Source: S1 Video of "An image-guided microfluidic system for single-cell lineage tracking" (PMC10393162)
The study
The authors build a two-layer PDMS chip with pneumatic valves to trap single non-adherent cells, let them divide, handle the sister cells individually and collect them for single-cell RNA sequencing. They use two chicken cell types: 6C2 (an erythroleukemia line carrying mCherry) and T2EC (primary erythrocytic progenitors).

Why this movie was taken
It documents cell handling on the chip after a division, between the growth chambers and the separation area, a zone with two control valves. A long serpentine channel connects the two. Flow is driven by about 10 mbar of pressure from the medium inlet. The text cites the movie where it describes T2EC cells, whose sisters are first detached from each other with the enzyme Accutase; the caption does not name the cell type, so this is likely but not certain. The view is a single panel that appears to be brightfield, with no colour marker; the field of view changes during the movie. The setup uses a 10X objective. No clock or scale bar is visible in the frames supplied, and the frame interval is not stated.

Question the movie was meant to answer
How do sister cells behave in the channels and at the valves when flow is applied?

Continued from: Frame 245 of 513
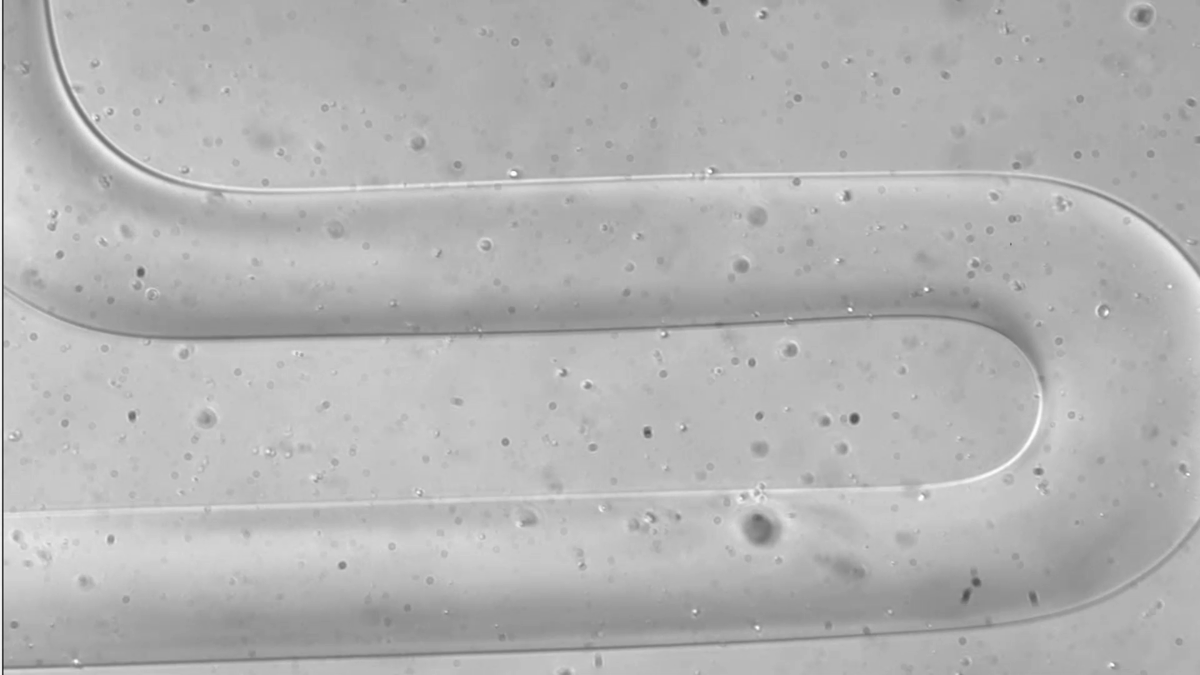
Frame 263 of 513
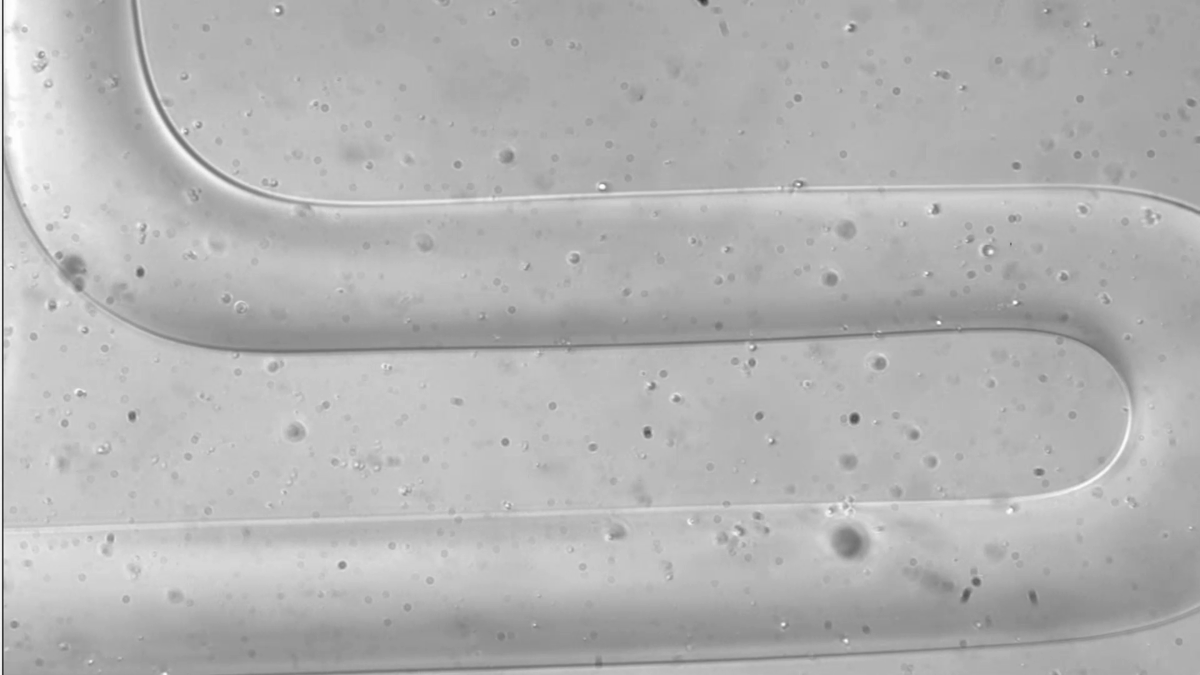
The medium carries the probable second sister out of the U-turn and into the straight upper lane, where the cell speeds up as predicted. After correcting for the chip's shift, the ringed cell travels about one and a half channel widths, roughly doubling its earlier pace per frame. The gain is gradual: still moderate through frame 254, then faster as the lane straightens. The same volume of medium must move faster through the narrower lane, and the cell lies near mid-channel, where laminar flow is quickest. A rise in driving pressure could add to this, but the timing at the bend exit favours channel geometry.

The dark clump on the outer wall of the next bend comes back into view from frame 248 and keeps its place against the wall while the cell advances. This clump, granular and multi-lobed, therefore resists flow that moves a free progenitor, which strengthens the case for adhered debris or a stuck, perhaps dying, cell cluster.

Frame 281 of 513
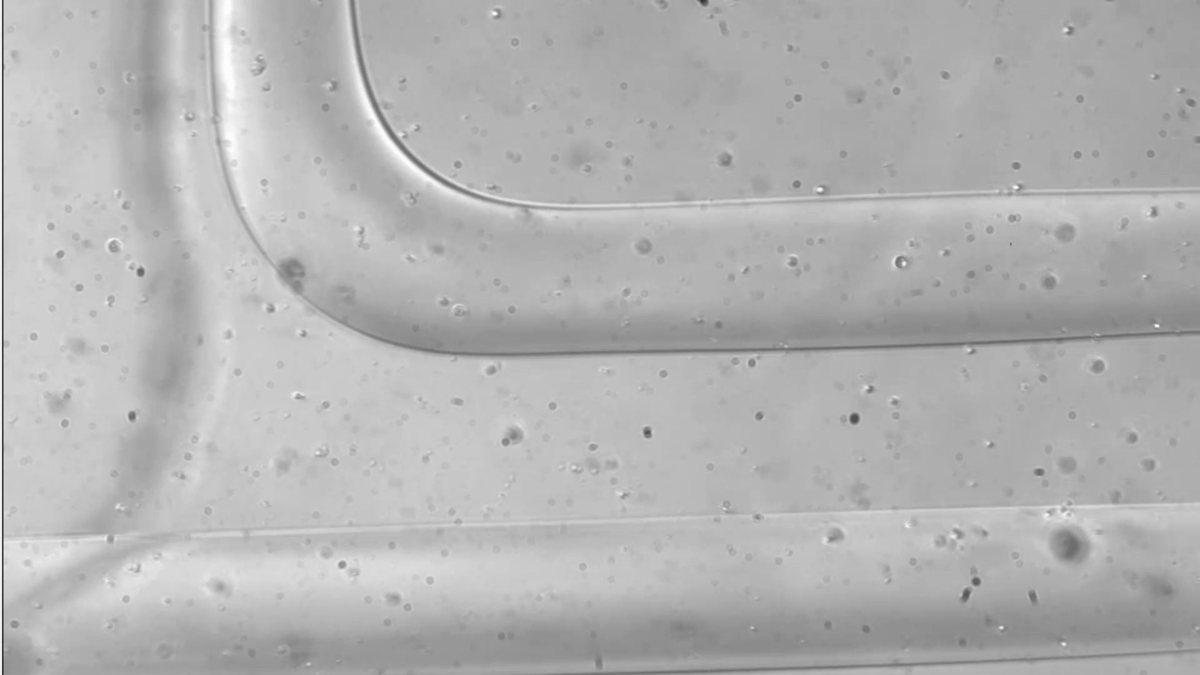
The medium carries the probable second sister steadily along the straight upper lane toward the next bend. Measured against the stuck clump on that bend's outer wall, the ringed cell covers about two channel widths, in nearly equal steps from frame 263 through 281. The acceleration seen at the bend exit has therefore levelled off, which supports narrowing of the channel as its cause; a continuing rise in pressure should have kept speeding the cell up.

The cell stays a little to one side of mid-lane without obvious sideways drift, as expected for a suspended progenitor following one laminar streamline, and it shows no halt that would suggest adhesion. A similarly ringed body in the PDMS beyond the bend keeps a fixed distance from the clump, so sustained travel remains the better evidence for a free cell. The wavy, out-of-focus band that crosses the lower lane does not look like a pneumatic control channel, since those are straight and in focus near the fork; it is probably a mark outside the flow layer, and the cell's steady progress shows that nothing there blocks flow.

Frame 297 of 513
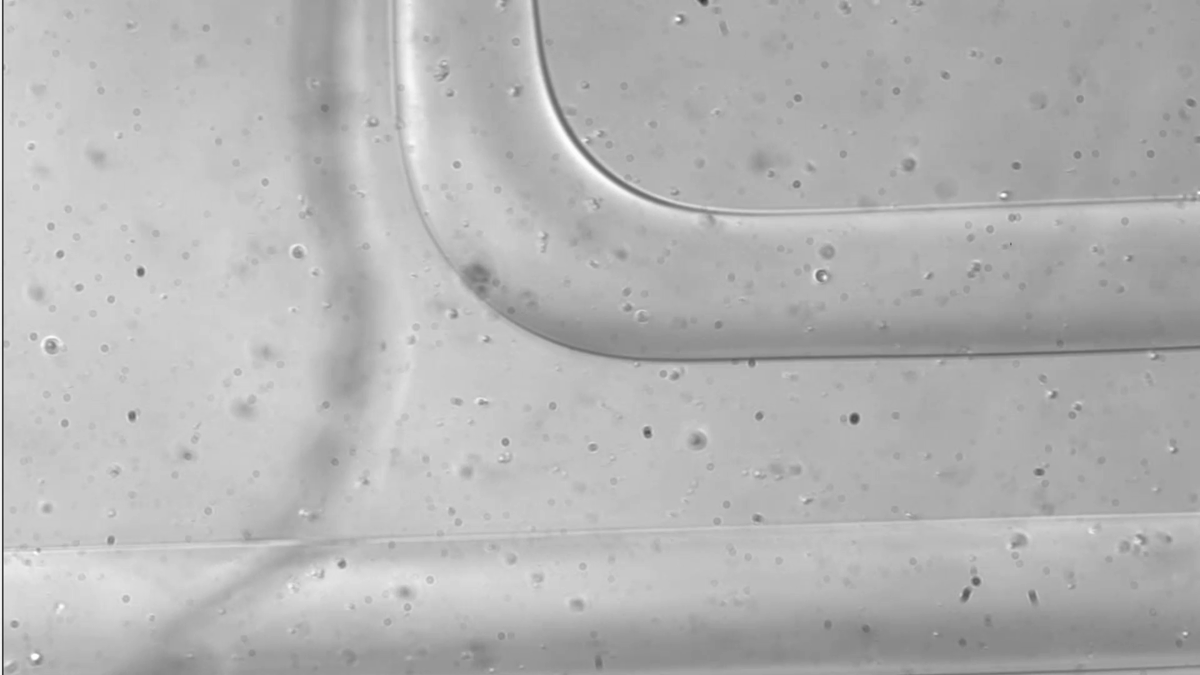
The medium keeps carrying the probable second sister along the upper lane, bringing it close to the next bend. Measured against the clump stuck on the bend wall, the ringed cell advances a little under two channel widths by frame 297, close to its pace over the previous interval. It also holds its position across the lane, slightly to the inner-wall side of the middle. Flow is therefore still roughly steady, and the cell shows no sign of moving under its own power.

Around frame 289 the cell passes over or beside a small group of specks fixed in the channel and briefly looks doubled, then separates from them without a clear halt. The contact may be only apparent, since brightfield superimposes different depths, but the cell did not get caught. The faint round body beside it at frame 297 keeps its distance from the clump, so it is not a travelling companion. The cell should slow slightly if the bend ahead widens as the U-turn did.

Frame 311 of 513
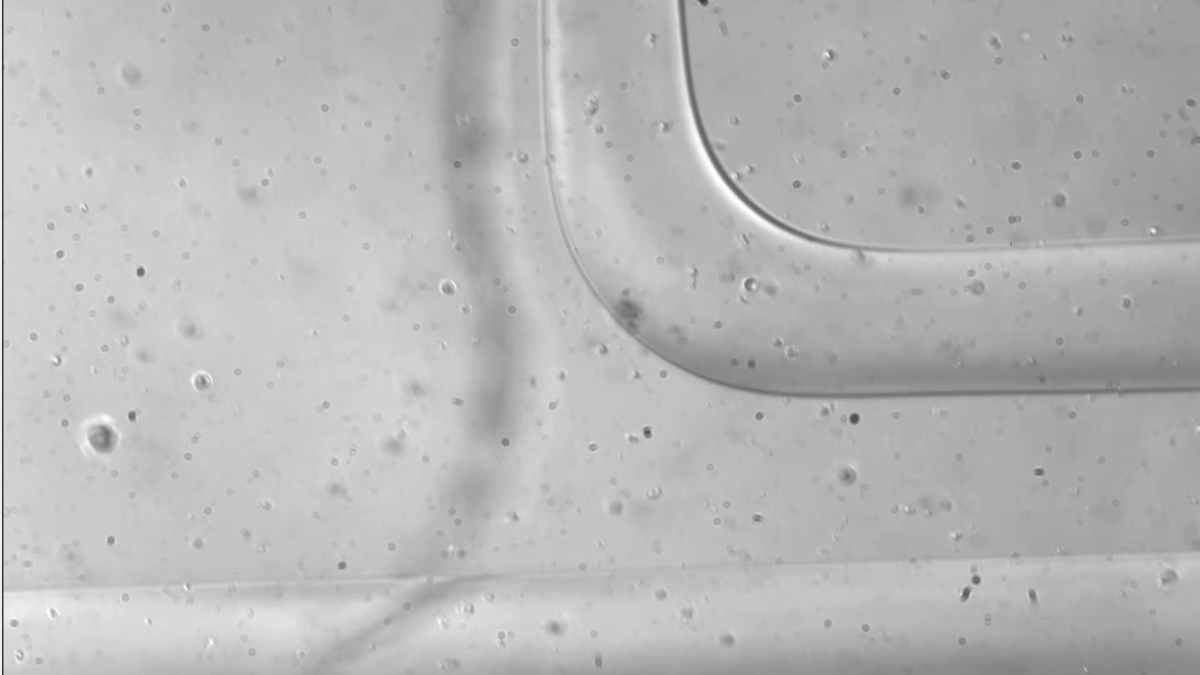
The medium carries the probable second sister to the start of the next bend, where the cell begins to turn toward the stem. Measured against the clump stuck on the outer wall, the ringed cell covers about one and a half channel widths, at nearly the same average pace as before. The slowing I predicted for the bend is not yet clear. Any drop in the last few frames is within the measurement scatter, and the cell has only just entered the wider part.

As its path curves, the cell stays slightly to the inner-wall side of mid-channel, having kept its lateral place since the straight lane. This again fits passive transport along one laminar streamline, which would probably take it past the wall-bound clump without touching it. The faint round body beside the cell at frame 297 is left behind, confirming that it is no companion. By frame 311 the cell lies against a fixed speck, so its altered outline is probably overlap rather than deformation.

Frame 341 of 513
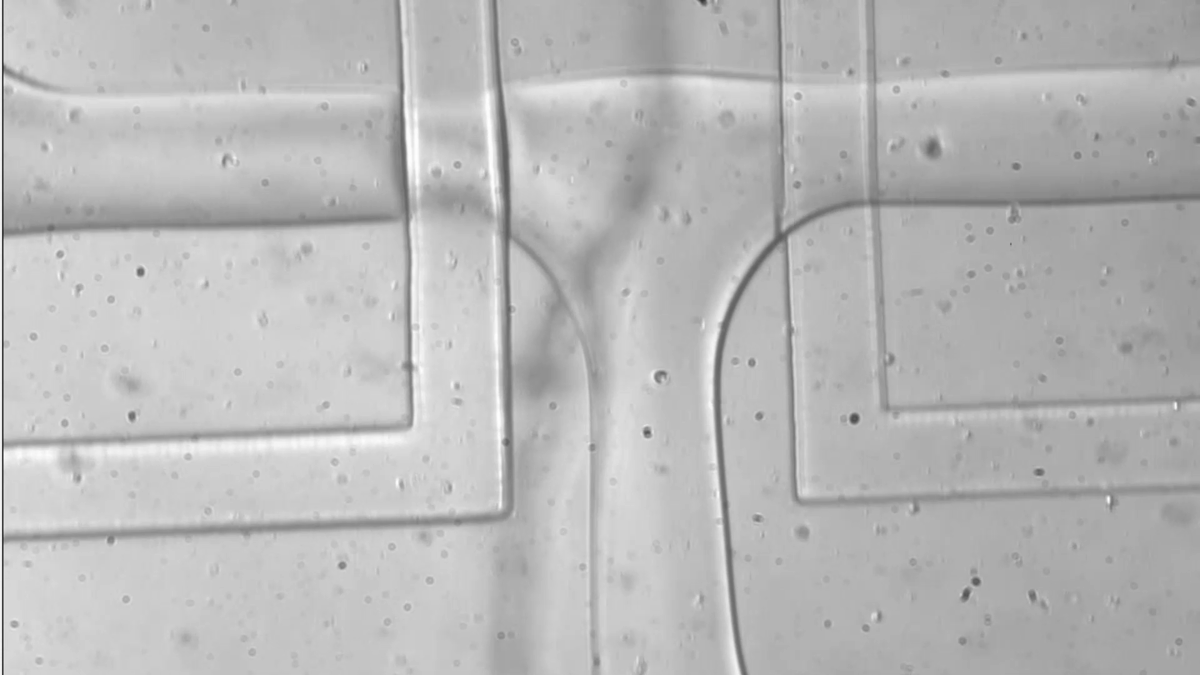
The medium carries the probable second sister out of the bend and up the stem to the fork, where the valves have been set to send it the other way. The channel walls are now continuous beneath the right valve but interrupted beneath the left, the reverse of the first cell's passage. The right arm is probably the outlet whose opening restored flow, while the closed left arm protects the first cell, which can be seen beyond that valve where it came to rest.

Relative to the chip, the travelling cell covers about three and a half channel widths, near its earlier average pace overall. It slows through the bend, to about two-thirds of its lane speed until frame 316, and then speeds up the narrower stem to about one and a half times its lane speed. This bears out the predicted slowing in a wider section and matches the first cell's pace at the same places, so the driving flow is reproducible. It passes the wall clump without catching and remains single near mid-stem.

The dark body beyond the right valve keeps its place with that arm now open to flow, so it is probably stuck material. The cell should next curve right.

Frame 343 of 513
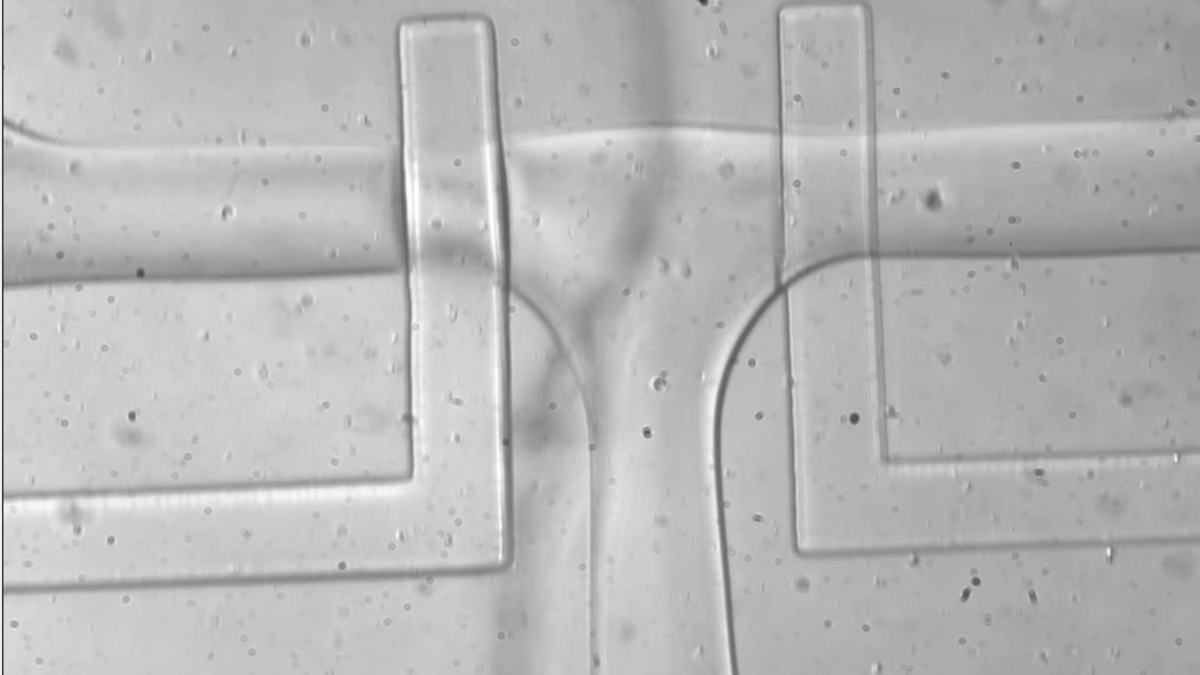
The medium brings the probable second sister closer to the mouth of the fork, still heading for the open right arm. The chip slides across the view while the ringed cell barely follows it, so relative to the channel walls the cell has advanced by roughly a third of a channel width. Nothing changes between frames 341 and 342, then everything moves at once, so a repeated or dropped frame makes its speed unreliable here.

The valves hold their states: the left arm's walls are still interrupted under its valve, and the right arm's remain continuous. The view now shows that each control channel dead-ends just past the flow channel, so it probably works by pressure bowing a membrane, without exchanging fluid with the cells.

The ringed body in the closed left arm is the first cell: it lies on the very spot, relative to the valve, where that cell stopped around frame 93, and no such body was there before it arrived. It has stayed parked while medium flows past its closed valve, so the valve seals well enough to shield it from the other arm's flow.

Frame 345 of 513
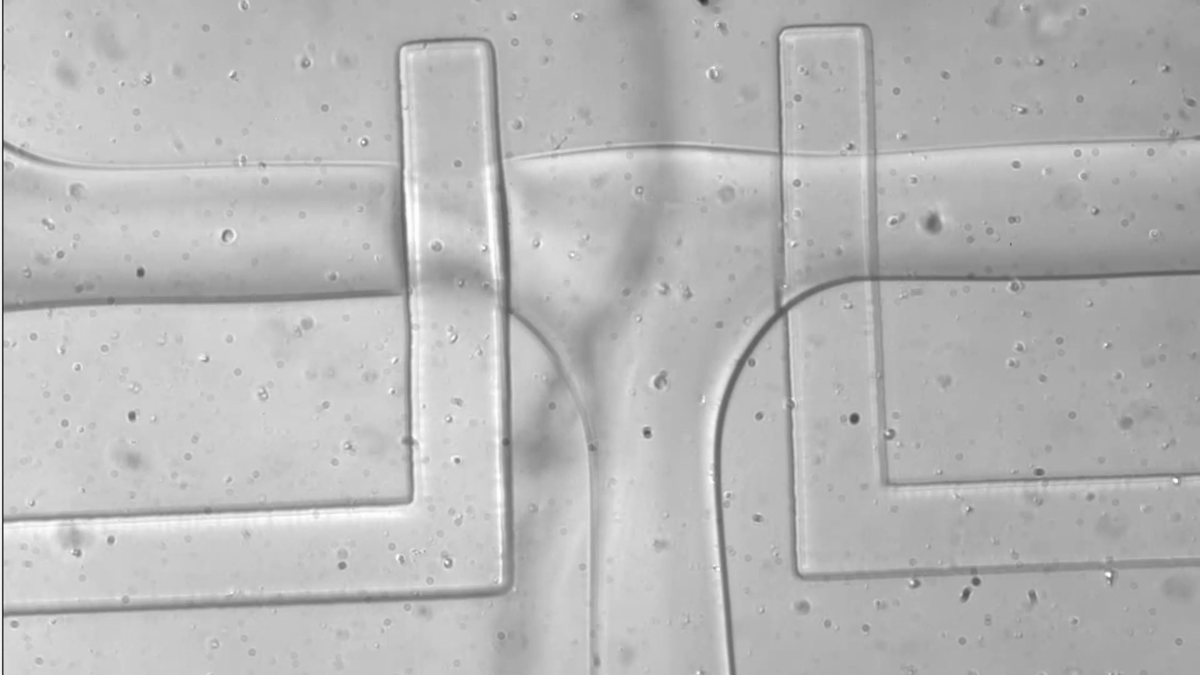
The medium carries the probable second sister just into the flare of the fork, on course for the open right arm. Between frames 343 and 344 the chip slides past while the ringed cell holds its place in view, so relative to the walls it advances by about one-fifth of a channel width. Nothing moves from 344 to 345, and since the whole scene is identical this is probably a repeated frame rather than a halt. Optical dirt also stays fixed in view, so this step alone cannot prove motion; the earlier passage through the bends is the stronger evidence for a cell.

The left valve still interrupts its channel walls, and the first cell, parked beyond it, moves exactly with the chip, as a suspended cell should in the still medium behind a shut valve. The travelling cell should slow as the fork widens, then veer right.

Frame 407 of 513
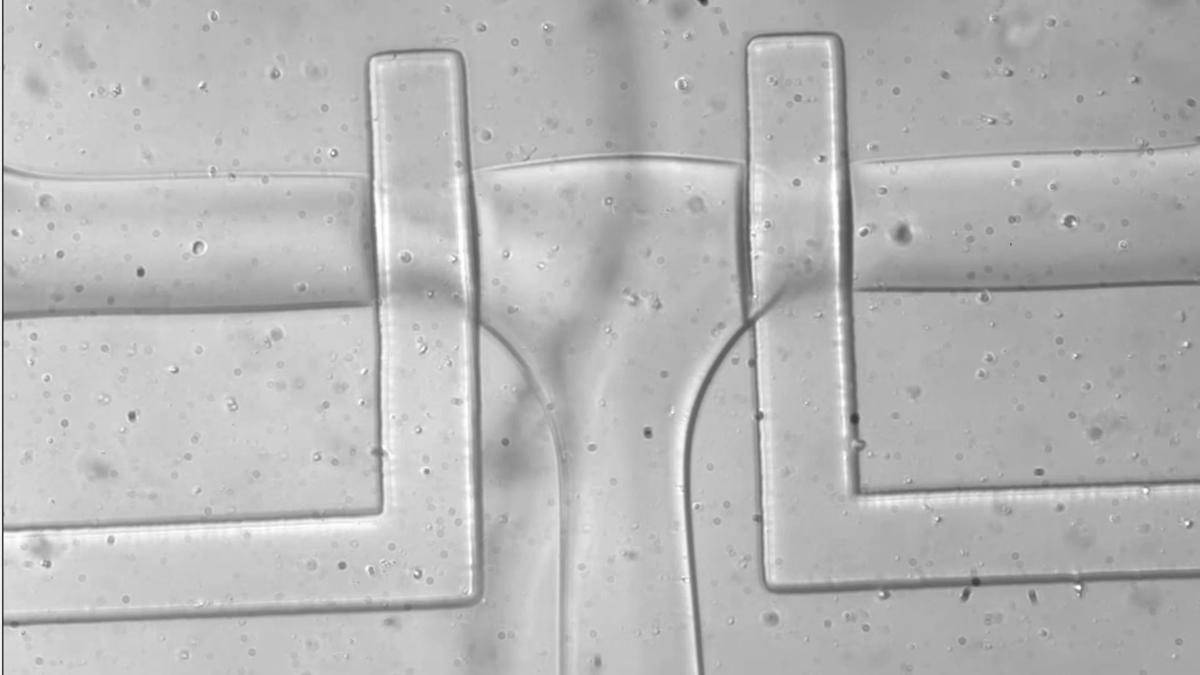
The medium steers the probable second sister into the right arm and under the open right valve, which then closes behind it, so each cell has been sent down a different branch. The ringed cell drifts over the specks fixed in the fork by frame 355 without catching, curves right by frame 366, passes beneath the valve at frames 373–378 and slips by the stuck dark body in the arm around frame 379. It slows to about a quarter of its stem speed in the fork, then hurries along the narrower arm, as the first cell did.

At frame 383 the channel walls become interrupted under the right valve, so its pressurised membrane has probably sealed the arm. The cell comes to rest in that same frame, well beyond the dark body, and is still there at frame 407. With both valves shut the medium has no outlet, and a cell moved only by drag stops with it, without visible coasting or creep afterwards. The first cell keeps its place in the left arm throughout, undisturbed by its neighbour's passage.

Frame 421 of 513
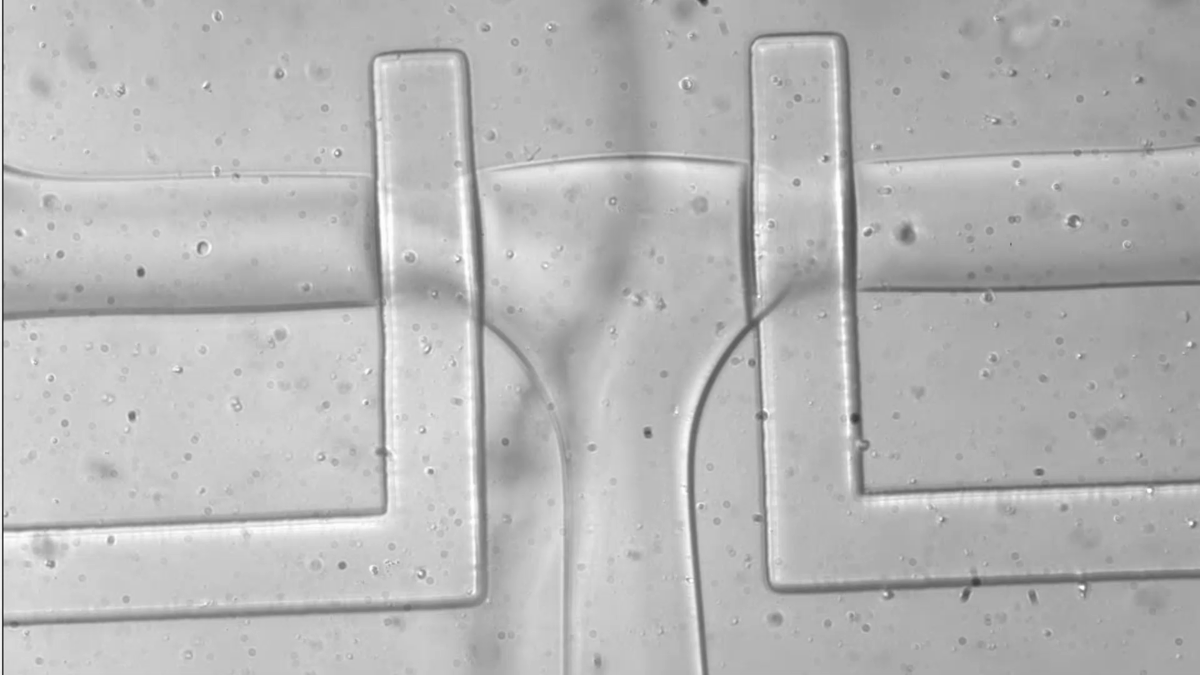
The two probable sisters now stay parked in separate arms, with no visible movement by either. Both valves still interrupt the channel walls beneath them. The cell in the right arm shifts only by the chip's small drift, keeping its distance from the stuck dark body beside it, and the first cell in the left arm likewise moves only with the chip. This fits the near-stop in flow expected once both outlets are shut: a non-adherent progenitor halts when its medium does. Any leak through either valve is too weak to carry a cell noticeably over this short interval.

Both bodies were seen arriving under flow and stopping when their valve closed, so old debris does not explain them. The first cell is the stronger test of the seal: it lies within a small fraction of its own width of where it stopped around frame 93, despite all the flow since. Both keep a smooth, rounded outline, though brightfield cannot establish viability. No further cell enters the fork.

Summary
The chip sorts non-adherent blood progenitors (probably T2EC) by letting medium drag them through a serpentine channel to a fork, where pressurised membranes open one arm at a time. A first cell is already travelling at frame 1. It rounds the bend, climbs the stem (frames 25–51), turns left in the fork, passes under the open left valve (about 83–89) and stops in the arm as that valve closes at frame 93.

With both outlets shut the medium stands still. A second cell waits in the lower lane, motionless from when it comes into view at frame 114 through 134. At frame 135 flow returns and it sets off, rounding the U-turn (201–245), the upper lane (263–297), the next bend and the stem (341). The valves are now reversed, so it turns right, passes under the right valve (373–378) and stops as that valve closes at frame 383. Both cells then stay parked to the end. The last 80 or so frames are practically unchanging, perhaps a held image, and add little.

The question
The movie answers well how single cells behave. Each cell travels alone and passively, slowing where the channel widens and speeding up where it narrows. Both move at about the same speed in the stem and both slow four- to fivefold in the fork, so the handling is reproducible. Neither catches on debris, and each enters whichever arm is open. The valves act within about a frame: the cells stop when the last outlet closes (93, 383), and the second starts abruptly at 135, most likely when the right valve opens, although that valve is out of view. The first cell shows no measurable shift from frame 97 to 421 while flow is used to move the second, so the left valve seals well.

The movie does not show that the two cells are sisters, because division and Accutase detachment are absent and they are already many channel widths apart. It also does not establish cell type, viability or speed in real units; the frames are unevenly timed, with many repeats.

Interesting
1. The two cells have different handling histories: the first is parked at frame 93, while the second waits, travels and is parked about 290 frames later. Extra waiting or shear could alter rapidly responding transcripts and mimic differences between sisters. The timing difference is certain; an RNA effect is a guess. Swap or match handling times and compare stress genes by sequencing.

2. A granular clump on the bend wall, a large dark body in the lower lane and another beyond the right valve resist flow that carries the free cells past them. They could be dying or adhesive cells, or non-cellular debris. Their immobility is clear, their identity is not. Stain for DNA, annexin V and membrane integrity, and try coated channels.

3. T2EC tend to stick to each other long after mitosis (PMC10929117), yet the second cell, if it is a T2EC, rests for at least 20 frames and then leaves within one frame of flow returning. Perhaps Accutase has stripped its surface adhesion proteins, or it sticks to cells but not to PDMS, or the rest was too short. I am sure of the behaviour, not its cause. Rest cells with and without Accutase for increasing times and measure the flow needed to move them.

